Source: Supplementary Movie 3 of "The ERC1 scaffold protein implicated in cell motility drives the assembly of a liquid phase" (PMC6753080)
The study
ERC1 (also called ELKS) is a scaffold protein that, with partners such as liprin-α1 and LL5, is implicated in cell migration. The authors study how ERC1 is organised in the cytoplasm, using tagged ERC1 in cultured cells, photobleaching, electron microscopy of purified protein and deletion mutants.

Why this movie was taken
COS7 cells, used as a simple, non-motile system, were transfected with GFP-tagged full-length mouse ERC1 and followed for many hours. Green is GFP-ERC1, the only marker; there is no membrane or nuclear marker. Expression levels can differ between cells. Single panel, 18 h, one frame every 5 min. The methods for this type of experiment describe fibronectin-coated dishes and a live-cell imaging system with a 20x lens, started right after transfection. No clock or scale bar is visible in the supplied frames, and some file frames are duplicates. Background brightness differs between the first and last frames; whether display contrast was held constant is not stated.

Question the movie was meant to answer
How is GFP-ERC1 distributed in the cells, and does this change over the hours after transfection?

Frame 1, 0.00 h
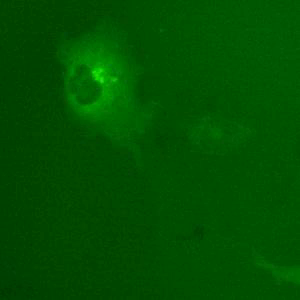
ERC1 is a long, largely coiled-coil scaffold protein that self-associates and binds partners such as liprin-α1 and LL5. In migrating cells these proteins gather near the leading edge, where they are thought to help adhesions turn over, and ERC1 also binds Rab6 on Golgi-derived carriers. COS7 cells barely migrate, so here they serve as living containers. As the transfected plasmid is expressed, GFP-ERC1 accumulates, and the movie asks whether it stays dispersed or gathers into assemblies as its concentration changes.

One cell is already clearly expressing the protein, so translation is under way in it even though filming is said to start right after transfection. Most of its GFP-ERC1 is spread through the cytoplasm, brightest around the nucleus, where the cell is probably thickest. The nucleus, dark and indented, largely excludes the protein, as expected for a large cytoplasmic scaffold. A cluster of bright granules sits against the nuclear indentation. These could be early ERC1 assemblies, ERC1 on Golgi or centrosomal membranes, or fluorescent material in lysosomes; without an organelle marker, one frame cannot decide. Two neighbours are much dimmer, reflecting low expression or just autofluorescence. No bright accumulation marks the cell edge.

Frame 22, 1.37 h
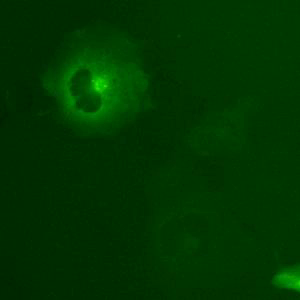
The expressing cell is gathering its GFP-ERC1 granules closer together while most of the protein stays dispersed in the cytoplasm. The scattered cluster, with its outlying granules, has drawn into a compact, rounded group within the nuclear hollow, and the nucleus now looks two-lobed. That hollow is where a centrosome and Golgi often sit, so dynein-driven transport along microtubules is a likely cause. This favours granules tied to that region, though it does not distinguish ERC1 assemblies from ERC1 on Golgi membranes or lysosomal material.

The cell's edge is active although its body stays put: a trailing process retracts within the first half hour, short protrusions come and go, and the outline becomes rounder. ERC1 forms no lasting accumulation there.

The neighbour at the field's margin, earlier possibly just autofluorescent, is probably expressing GFP-ERC1. It brightens steadily as its thin process withdraws, though thickening of the cell may contribute, and the darker background in the last frame exaggerates the contrast.

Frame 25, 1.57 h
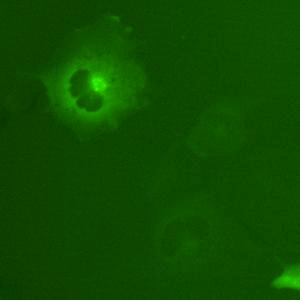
The GFP-ERC1 cell is reshaping its edge, while the protein inside keeps the same arrangement. Within about 12 minutes the rounded margin becomes angular as the cell extends on one side, draws a neighbouring flank into a point and pushes out a smaller projection opposite the first. This is probably local actin-driven protrusion between sites of adhesion, since the nucleus and cell body stay in place.

Small bright patches now mark the tip of the largest extension. They could be ERC1 recruited to the edge, as in migrating cells, or simply a ruffle that folds more cytoplasm into the light path. A similar spot on the opposite margin came and went between frames, so persistence will be the test.

The granule cluster holds its place in the nuclear hollow, which fits anchoring around the centrosome or Golgi. Its granules look more merged, but focus could do this. The whole background has brightened, largely as an added offset. With it subtracted, the cell's total signal is only about 3% higher, so these 12 minutes show no marked rise in expression.

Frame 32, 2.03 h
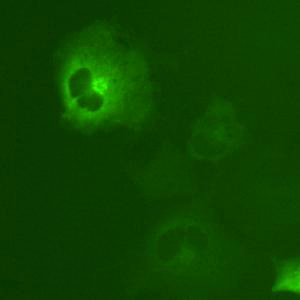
The GFP-ERC1 cell is withdrawing one flank while keeping a broad lamella on the other. The pointed flank first splits into two horns around a concave edge, then retracts after about 1.8 h, probably as adhesions release and actomyosin pulls the edge in. The margin now lies close to the nucleus, and GFP-ERC1 looks brighter there, most simply because the cytoplasm has thickened. It also fills the cleft between the nuclear lobes, which may even be two nuclei.

The patches at the tip of the extension shift, then fade, which favours transient ruffles over stable ERC1 recruitment.

The juxtanuclear granules stay put but now resolve as a ring around a dimmer centre, so their earlier apparent merging was probably a focus effect. A ring fits clustering around a centrosome or Golgi, though neither is labelled.

The dim neighbours stand out better, with a faint glow in the lower cell's nuclear hollow. This may be early expression, but the darker background and sharper focus could also explain it.

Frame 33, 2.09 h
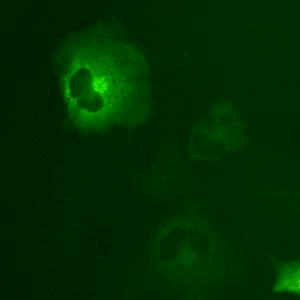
The GFP-ERC1 cell changes little in this single five-minute step, but its cytoplasm now looks finely granular, with small puncta along the thin strip beside the nucleus and scattered around the juxtanuclear cluster. These could be new ERC1 assemblies or ERC1 on vesicles. The strip sharpens abruptly, so a slight focus shift may contribute. On the lamella side, however, the grain has been building slowly since about 1.8 h and hardly jumps here, which favours real structures that are growing. The background has dropped again, but only as an offset that leaves contrast unchanged. Persistence and growth over later frames would favour assembly.

The juxtanuclear cluster holds its position, supporting anchoring, but its dim centre has filled in. The ring is therefore not a stable feature, and my earlier use of it as a hint of a centrosome or Golgi should carry little weight.

The retracted flank stays close to the nucleus and loses its small spikes, while the broad lamella persists without edge enrichment of ERC1. The lower neighbour keeps its faint glow in the nuclear hollow despite the darker background, so it is probably a real cellular signal, though autofluorescence remains possible.

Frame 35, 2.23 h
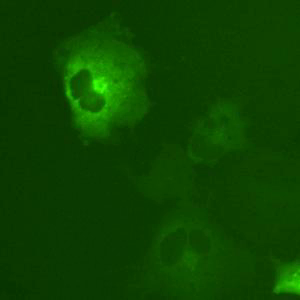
The GFP-ERC1 cell is again remodelling its edge around a stationary nucleus. It pushes a blunt lobe out past the lower nuclear lobe, with a faint spot at its tip, while the broad lamella draws in slightly and becomes scalloped. This is probably local actin protrusion balanced by contraction elsewhere. The lobe carries dispersed GFP-ERC1 with no marked edge enrichment, and the tip spot could be a small ruffle.

The fine cytoplasmic grain persists beside the nucleus and strengthens slightly on the lamella side, so it passes a first persistence test, although no discrete bodies stand out yet. The juxtanuclear cluster stays anchored, with its dim centre visible again.

The neighbour at the field's margin now shows a few bright granules in previously more even cytoplasm. These may be ERC1 assemblies or labelled vesicles, but need following. The lower neighbour appears to have two nuclei separated by a thin cytoplasmic strip, with its faint glow between them. The raised background is again an offset. With it subtracted, the brightest cell's total signal is about a quarter higher than at 1.57 h, so GFP-ERC1 is still accumulating.

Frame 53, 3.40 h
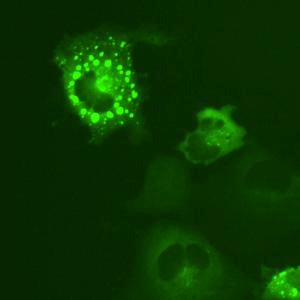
GFP-ERC1 is leaving its dispersed state and condensing into many round cytoplasmic bodies, probably because rising expression has carried this self-associating scaffold past a concentration threshold. The cell's total signal, with background subtracted, climbs by about 40% over this interval, which fits. Small puncta appear by 2.4 h beside the nucleus, along the retracted flank, and reach the opposite side by about 2.8 h. They then enlarge into filled spheres, largest around the nucleus, while the cytoplasm between them stops brightening and dims after about 2.8 h, as if they were drawing on the soluble pool. Persistence and growth rule out a focus effect. Round shape and coarsening suggest liquid-like condensates, but individual fusions are not resolved, and aggregates or coated vesicles remain possible.

The juxtanuclear cluster stays put and hazier than the spheres, so it is probably a different pool. The cell also draws in its broad lamella.

The marginal neighbour now fills with bright puncta, and the middle one brightens, with small granules beside its nucleus. The dimmer lower cell forms no comparable spheres, consistent with a threshold.

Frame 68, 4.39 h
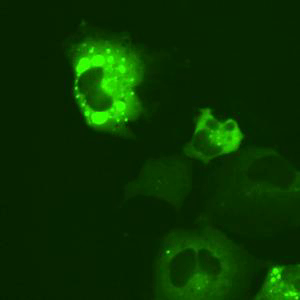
GFP-ERC1 bodies are coarsening into fewer, larger ones, and fusion now appears to contribute. Below the nucleus, separate spheres draw into a touching row by 4.06 h, join into one elongated mass by 4.19 h, then become more compact by 4.39 h. Joining and rounding over minutes favours viscous, liquid-like condensates over rigid aggregates, though saturated signal could hide a boundary between touching bodies. Small bodies also become scarcer, through fusion or loss of material to larger ones. The largest lie against the nucleus, perhaps gathered there as the cell's edge retracts.

The cytoplasm between bodies brightens late, especially opposite the nucleus. Continued synthesis, cell thickening, defocus or partial dissolution could explain this. The nucleus now looks like one deeply indented body, making my two-nuclei suggestion unlikely.

The marginal neighbour's puncta enlarge too. The middle cell brightens as it contracts, with granules beside its nucleus and dark, probably vacuolar compartments excluding ERC1. The dim lower cell gains a bright spot, perhaps a first assembly, but its persistence is untested.

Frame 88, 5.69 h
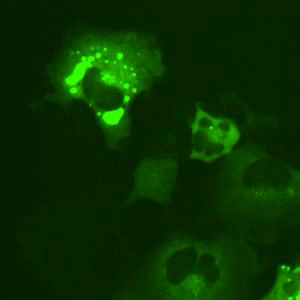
GFP-ERC1 bodies keep meeting, fusing and parting, so they are soft and can be remodelled within the five minutes between frames. Two bodies capping one end of the nucleus touch and separate again before 4.84 h, form one compact body by 4.91 h, and are then drawn into a smooth rod by 5.04 h. Compacting first and stretching afterwards suggests that outside forces, rather than slow flow, set the elongated shape; the nucleus and cytoskeleton probably confine it. In another COS7 cell of this study, filmed about twice a second, two touching ERC1 droplets merge and round up within about 20 s. The rod later becomes irregular and bends along the nucleus as other bodies join or touch it. The mass at the opposite end lengthens and compacts more than once, ending with a corner drawn along the nucleus. Saturation still hides internal boundaries.

The cell also respreads, sending out a long process and then a broad lamella, while its flank pulls in beside the nucleus. The cytoplasm dims as it spreads, yet total signal falls by less than a tenth, so the late brightening at 4.39 h was probably mostly thickness. Large bodies stay perinuclear and the new edge gains no ERC1 enrichment.

The lower cell's bright spot fades by 4.84 h, so it was not a lasting first assembly. The middle cell becomes more vacuolated and forms granules but no large spheres despite its bright cytoplasm, so brightness alone does not predict coarsening.

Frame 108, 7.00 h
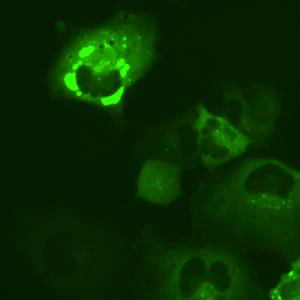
The large GFP-ERC1 bodies behave as soft, deformable masses that are moulded against a turning nucleus as the cell draws in its lower process. The mass at that end stretches into a rod by 6.02 h, bends along the nucleus, compacts by 6.81 h and ends as a crescent. Nuclear turning and cortical tension probably squeeze it, while surface tension or further contraction shortens it again. This fits liquid-like condensates better than rigid aggregates.

Bodies also come apart and rejoin: the long mass on the opposite flank is two bodies at 6.02 h, one by 6.15 h and two again by 6.35 h, then regroups differently. Forces in the cytoplasm may split it, but touching bodies with saturated signal could merely separate. Above the nucleus, several spheres give way to one elongated body by 7.00 h, probably by fusion.

The juxtanuclear granules swing round with the nuclear hollow and do not coarsen, supporting a separate pool tied to that site. Puncta beside the right-hand neighbour's nucleus likewise stay small, consistent with low expression or labelled organelles. The middle cell respreads and dims but keeps its vacuole-like compartments, so its earlier brightness partly reflected thickness.

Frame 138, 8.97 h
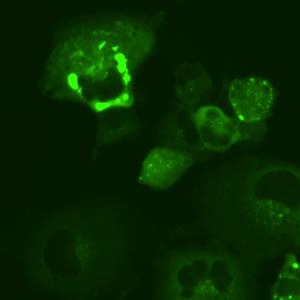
The nucleus of the brightest cell keeps turning, and its large GFP-ERC1 bodies travel around it in the same sense while they join, separate and deform. Between 7 and 9 h the nuclear hollow swings by roughly 40°. Bodies from one flank reach the nucleus's lower edge by 7.9 h, while those at the lower edge move up onto the other flank. They are probably carried by whatever forces turn the nucleus. Two on that flank join by 8.12 h and lie in a beaded chain by 8.97 h, while the body now at the lower edge is drawn into a flat bar. Liquid-like condensates squeezed between nucleus and cortex could do this, although saturation still prevents telling fission from separation of touching bodies. The cell's total signal falls by about a fifth, through bleaching, turnover or reduced synthesis, so its bodies are no longer being fed as before.

Assembly is now beginning in other cells. A dim, flat neighbour shows fine granules by 7.99 h, then rounds up, brightens and carries many distinct puncta, several at its periphery. Its summed signal doubles within about an hour, which rounding alone would not produce, so expression is probably rising; early mitosis or stress could explain the rounding. The compact angular cell likewise brightens and gains puncta. The right-hand cell's granules stay small beside its nucleus, consistent with a separate pool or low expression.

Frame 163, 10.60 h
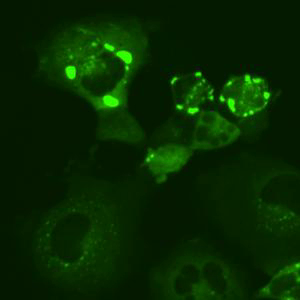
Assembly of GFP-ERC1 is spreading through the population. In the formerly dim cell beside the rounded one, a faintly outlined rim fills with peripheral puncta by 9.82 h, which become fewer, larger bodies by 10.60 h while the cytoplasm between them stays dark. This fits rising expression feeding condensates that keep the soluble pool low. The rounded neighbour coarsens likewise. Its prolonged rounding without division makes my early-mitosis suggestion less likely. Bodies in both cells lie mainly at the periphery, perhaps because a central nucleus leaves only a thin cytoplasmic shell, or because cortical partners hold them.

In the brightest cell, the flat bar below the nucleus rounds into a sphere by 9.82 h, is distorted at 10.08 h and compact again by 10.34 h. Repeated recovery favours viscous condensates, although contraction could help.

The lower-left cell gains fine perinuclear puncta from about 10.1 h, possibly first assemblies or labelled vesicles. The vacuolated and angular cells keep bright, dispersed ERC1 without comparable coarsening, so brightness still predicts assembly poorly.

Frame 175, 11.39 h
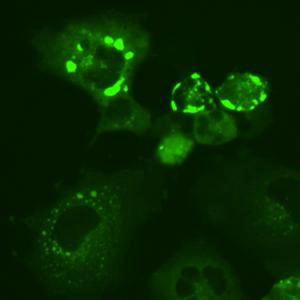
GFP-ERC1 assembly has now taken hold in the lower-left cell. Its fine perinuclear puncta persist and enlarge, and two larger bodies stand out above the nucleus by 11.39 h. Steady growth favours condensates over my alternative of labelled vesicles, probably fed by rising expression, since the cell's summed signal also climbs. The dim cell beneath the brightest one gains fine puncta from about 10.9 h, as its nucleus becomes visible, so focus may contribute.

In the brightest cell the nucleus turns further, its hollow now well round from where it began. The body at its upper right shoulder compacts by 10.93 h, links with the smaller body beside it into one thinning curved band at 11.13 h, and then gives way to separate compact bodies. Stretching before separation suggests fission of a liquid-like condensate, although two touching bodies exchanging places could look the same. The lower body also elongates along the nucleus.

Peripheral bodies in the rounded cells flatten into arcs, either squeezed against the cortex or spreading on cortical partners. The angular cell develops a knobbly, bleb-like edge, then rounds and brightens while its footprint roughly halves and its total signal falls slightly. Contraction, not new expression, therefore explains the brightening, probably with stress, and its dispersed ERC1 still does not coarsen.

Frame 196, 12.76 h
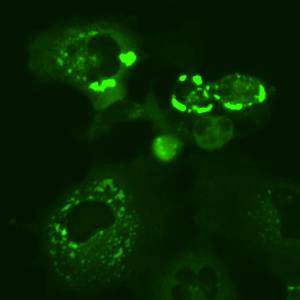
The large GFP-ERC1 bodies in the brightest cell are redistributing into two main masses. Bodies beside and below the nucleus line up as a curved band by 11.85 h, separate by 12.04 h, and the side body flattens along the nucleus before compacting by 12.57 h. Shape recovery again suggests liquid-like condensates, but such quick joining and separation could also be touching bodies rearranging. The large body on the opposite side gives way to small puncta, through breakup, dissolution or movement along the nucleus. The nearby cell edge pulls in, leaving one mass bulging at the margin.

The lower-left cell's puncta multiply and enlarge around the nucleus, many into irregular clusters, probably as synthesis continues and neighbouring bodies meet before they can round up. In the rounded pair, peripheral bodies consolidate into longer arcs against the cortex.

The angular cell becomes nearly spherical by 11.85 h yet keeps mostly dispersed ERC1 with only small puncta, so rounding alone does not drive coarsening.

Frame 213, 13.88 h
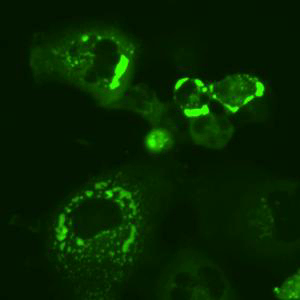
The brightest cell gathers its two large GFP-ERC1 masses into one long body beside the nucleus. The lower mass first stretches into a thin band along the nucleus by 12.89 h, breaks into several rounded pieces by 13.09 h, and by 13.16 h is mainly one compact sphere with a few small puncta along the band's former path. A liquid thread pulled out, beaded and drawn together by surface tension would do this, which strengthens the condensate reading. The side mass then extends along the nucleus and meets the lower one by 13.48 h. They part, and join again by 13.88 h, as the flank respreads; saturation could still hide a boundary.

In the left rounded cell, the two lower peripheral bodies join by 13.16 h and are still together at 13.88 h. The product remains flattened, so cortical confinement or adhesion probably outweighs its rounding. Its partner's long arc re-divides.

The lower-left cell coarsens rapidly after 13.48 h, forming elongated bodies flanking its nucleus while fine puncta persist below. The small spherical cell still keeps much dispersed ERC1, but one side brightens from about 13.2 h and tightens into a single bright patch by 13.88 h. This is perhaps its first large body, though the thick cell is partly out of focus.

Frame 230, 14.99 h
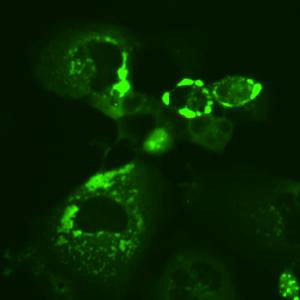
The large GFP-ERC1 bodies repeatedly stretch, neck and re-gather, as liquid-like condensates deformed by cell movement would. In the brightest cell, the long body shortens into a compact mass by 14.40 h, is drawn into a band along the nucleus by 14.79 h, and then beads into two swellings joined by a thin neck. Surface tension breaking up a thread is the simplest explanation, though contractile forces may contribute.

In the left rounded cell, the joined lower body splits by 14.27 h, so that joining did not last. Its parts rejoin in a continuous arc at 14.60 h, which divides into compact bodies within about 12 minutes, suggesting that cortical forces keep remodelling them.

The lower-left cell extends a corner toward the spherical cell, and its scattered upper bodies gather into one irregular mass stretched along that edge. Cytoplasmic flow or edge tension probably brings them together, while the elongated body on the opposite flank gives way to smaller ones.

The marginal neighbour, which had largely slipped out of the field, probably returns as the bright cell there contracts and resolves many rounded bodies, likely condensates. The spherical cell elongates slightly and keeps its one bright patch among dispersed ERC1.

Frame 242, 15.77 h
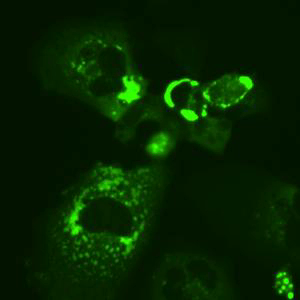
GFP-ERC1 assemblies take opposite paths in neighbouring cells, so local mechanics now seem to shape them as much as protein level. In the lower-left cell, the mass along the upper edge loosens into strands by 15.12 h, separates into clumps as that edge becomes notched around 15.4 h, and is mostly scattered puncta by 15.77 h. My "one irregular mass" was therefore probably a crowd of unfused bodies, pulled apart as the edge remodelled, though partial dissolution is possible. The left-flank body persists and another gathers at the nucleus's lower right.

In the left rounded cell, two upper bodies join, redivide by 15.51 h, and the larger part then merges with the side body into a long crescent. It bends along the cortex instead of rounding up, consistent with confinement or cortical adhesion.

The brightest cell draws its beaded band into one mass, but this ends jagged and lobed, showing that active forces or slow relaxation can outweigh surface tension. The cell at the lower margin has rounder, better separated bodies, consistent with condensates. The small spherical cell barely changes.

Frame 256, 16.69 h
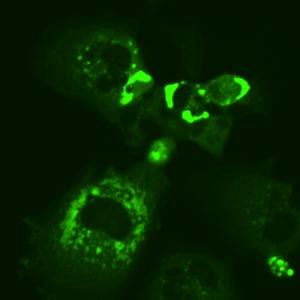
GFP-ERC1 bodies keep exchanging between joined and separated states. In the brightest cell, the jagged mass sheds a lower part by 16.10 h. Most of the material then gathers low by 16.36 h, leaving a small upper body, before becoming one elongated mass and finally two lobes joined by a thin, curved strand. Contractile pulling as the nearby edge retracts probably stretches a liquid-like material, though saturation may hide contacts between separate bodies.

In the left rounded cell, the crescent shifts along the cortex and shortens into a thick wedge, while the lower body gains a thin bridge to a small neighbour, either contact or an early merger. Its partner's outer cap lengthens into a crescent as the rim puncta become fewer.

The lower-left cell regroups its scattered upper puncta into a band over the nucleus by 16.23 h, which loosens again by 16.56 h as puncta draw in around the nucleus. Such quick reversal favours crowding over the dissolution I allowed at 15.77 h. The spherical cell's bright patch, already present for some three hours, sharpens into one distinct body by about 16.3 h while the rest stays dispersed. This is limited coarsening in a cell that is also shrinking.

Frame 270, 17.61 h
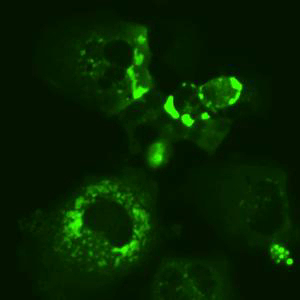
GFP-ERC1 bodies are still breaking and reshaping near the end of the movie, so coarsening has not settled into one large body per cell. In the brightest cell, the strand between the two lobes gives way by 16.82 h. The upper material is drawn into a thin band along the nucleus, and the lower curls around an ERC1-poor gap, perhaps a vacuole, by 17.28 h. Both become irregular fragments as the flank respreads, which suggests that cell movement keeps deforming them against surface tension.

In the left rounded cell, the thin bridge is lost by 16.82 h and the larger body rounds up, as a retracting liquid neck would, so the contact did not become a lasting merger. The wedge extends a fine tail along the cortex, withdraws it by 17.48 h, and slides toward the lower body without clearly joining.

The partner's crescent thins into two unequal swellings. The lower-left cell keeps clumps flanking its nucleus among many small puncta. The spherical cell's bright body persists but lengthens and blurs. The lower cell with the lobed nuclei, until now mostly smooth apart from its granules, shows brighter fine puncta over and between the lobes. These may be late assemblies or labelled organelles coming into focus.

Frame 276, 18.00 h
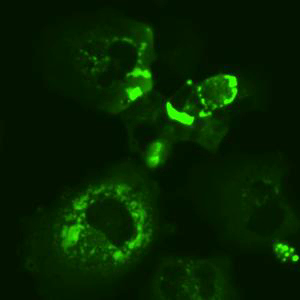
GFP-ERC1 bodies fuse in the left rounded cell, giving the clearest merger sequence so far. The wedge and lower body make contact by about 17.7 h, form a notched mass by 17.80 h, and become one mostly smooth crescent by 18.00 h. Contact followed by smoothing of the notch fits coalescence. The roughly 20 minutes it takes need not mean a stiff material: in another COS7 cell of this study two ERC1 droplets merge and round up within about 20 s. Here the bodies are flattened along the cortex, so confinement or cortical adhesion probably slows smoothing and prevents rounding; earlier joinings there reversed, so permanence is unproven. The partner's two swellings also join into a crescent by 17.74 h, but a notch returns at the end.

In the brightest cell, the lower fragment rounds up by 17.74 h, then becomes angular. Upper fragments form a rod that shifts into a crosswise bar, leaving beads along the nucleus, probably through cytoplasmic forces. The lower-left cell's clumps rearrange, and the spherical cell keeps its lengthened bright body in otherwise dispersed ERC1.

Over 18 h, ERC1 passes from dispersed protein to remodelled, condensate-like bodies in several cells, though saturation and sparse sampling leave individual fusions and fissions hard to prove in this movie alone.

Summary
ERC1 is a self-associating, largely coiled-coil scaffold. As synthesis continues, these cells probably pass a threshold above which the soluble protein gathers into dense bodies. At 0 h one cell already expresses GFP-ERC1, mostly dispersed and excluded from the nucleus, with a juxtanuclear granule cluster. Its total signal roughly doubles from about 0.8 to 3 h. Puncta form from about 2.4 h and by 3.4 h are spheres, while the cytoplasm between them dims. From about 4 h the bodies join, stretch, separate and rejoin without settling into one mass. Between about 5 and 12.5 h the nucleus turns by roughly 140° and the bodies travel around it. That cell's total signal falls steadily after about 4.5 h. The cell at the field's margin gains puncta by 3.4 h, two rounding cells at about 8–10.6 h and the lower-left cell at 10–11.4 h. In the rounded pair the bodies become crescents along the cortex, and two merge between 17.7 and 18.0 h. Nuclear turning, spreading and contraction probably deform the bodies throughout. Liquid-like condensates explain this best. Companion movies of COS7 cells support it: two droplets fuse and round up within about 20 s, one divides within about half a minute, and a bleached droplet regains half its lost signal in about 15 s and four fifths in a minute. Five-minute sampling must therefore miss many fusions and fissions here.

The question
GFP-ERC1 is at first mainly dispersed in the cytoplasm (0.00–2.23 h), then concentrates in large bodies beside the nucleus or along the cortex in several cells (8.97, 13.88 and 18.00 h). The change is staggered between cells, and some keep dispersed protein or only small granules. The movie answers the distribution question clearly for the cells that convert, because their bodies persist for hours. It answers only partly why. Signal rises before or during assembly in the first, rounded and lower-left cells, so rising expression is the likely driver, but brightness is not calibrated. Once formed, bodies survive in the first cell although its signal falls by more than half. Whether endogenous ERC1 does this remains open.

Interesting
1. Brightness predicts assembly poorly. At about 8–10 h the angular and vacuolated cells have bright, dispersed ERC1 and only small puncta, while dimmer cells are starting to fill with bodies. The angular cell later blebs, shrinks to about a third of its footprint and gains one bright body from about 13.4 h, so its late brightness is a poor comparison. Partner levels, phosphorylation or cell health may set the threshold. I am moderately confident of the mismatch, as thickness affects widefield brightness. Calibrated confocal imaging with a volume marker, plus altered liprin-α1 or LL5 levels, would test it.

2. Bodies in the rounded pair stay curved along the cortex, even after merging (18.00 h). Since isolated droplets round up in seconds, something holds them flat: adhesion to cortical partners or squeezing beside the nucleus. LL5 is a candidate, because endogenous LL5 accumulates in GFP-ERC1 condensates (PMC10337942). The shape is clear, the cause uncertain. Membrane and nuclear markers, LL5 depletion and actomyosin inhibition would help.

3. Granules in the brightest cell's nuclear hollow persist without coarsening, follow the hollow as the nucleus turns, and dim over time. They may be ERC1 on Golgi-derived membranes, since ELKS1 binds Rab6 and its condensates gather Rab6-coated vesicles (PMC10267580), or lysosomal material. Confidence in a separate pool is moderate, in its identity low. Rab6, Golgi and lysosome markers with photobleaching of both pools would test this.

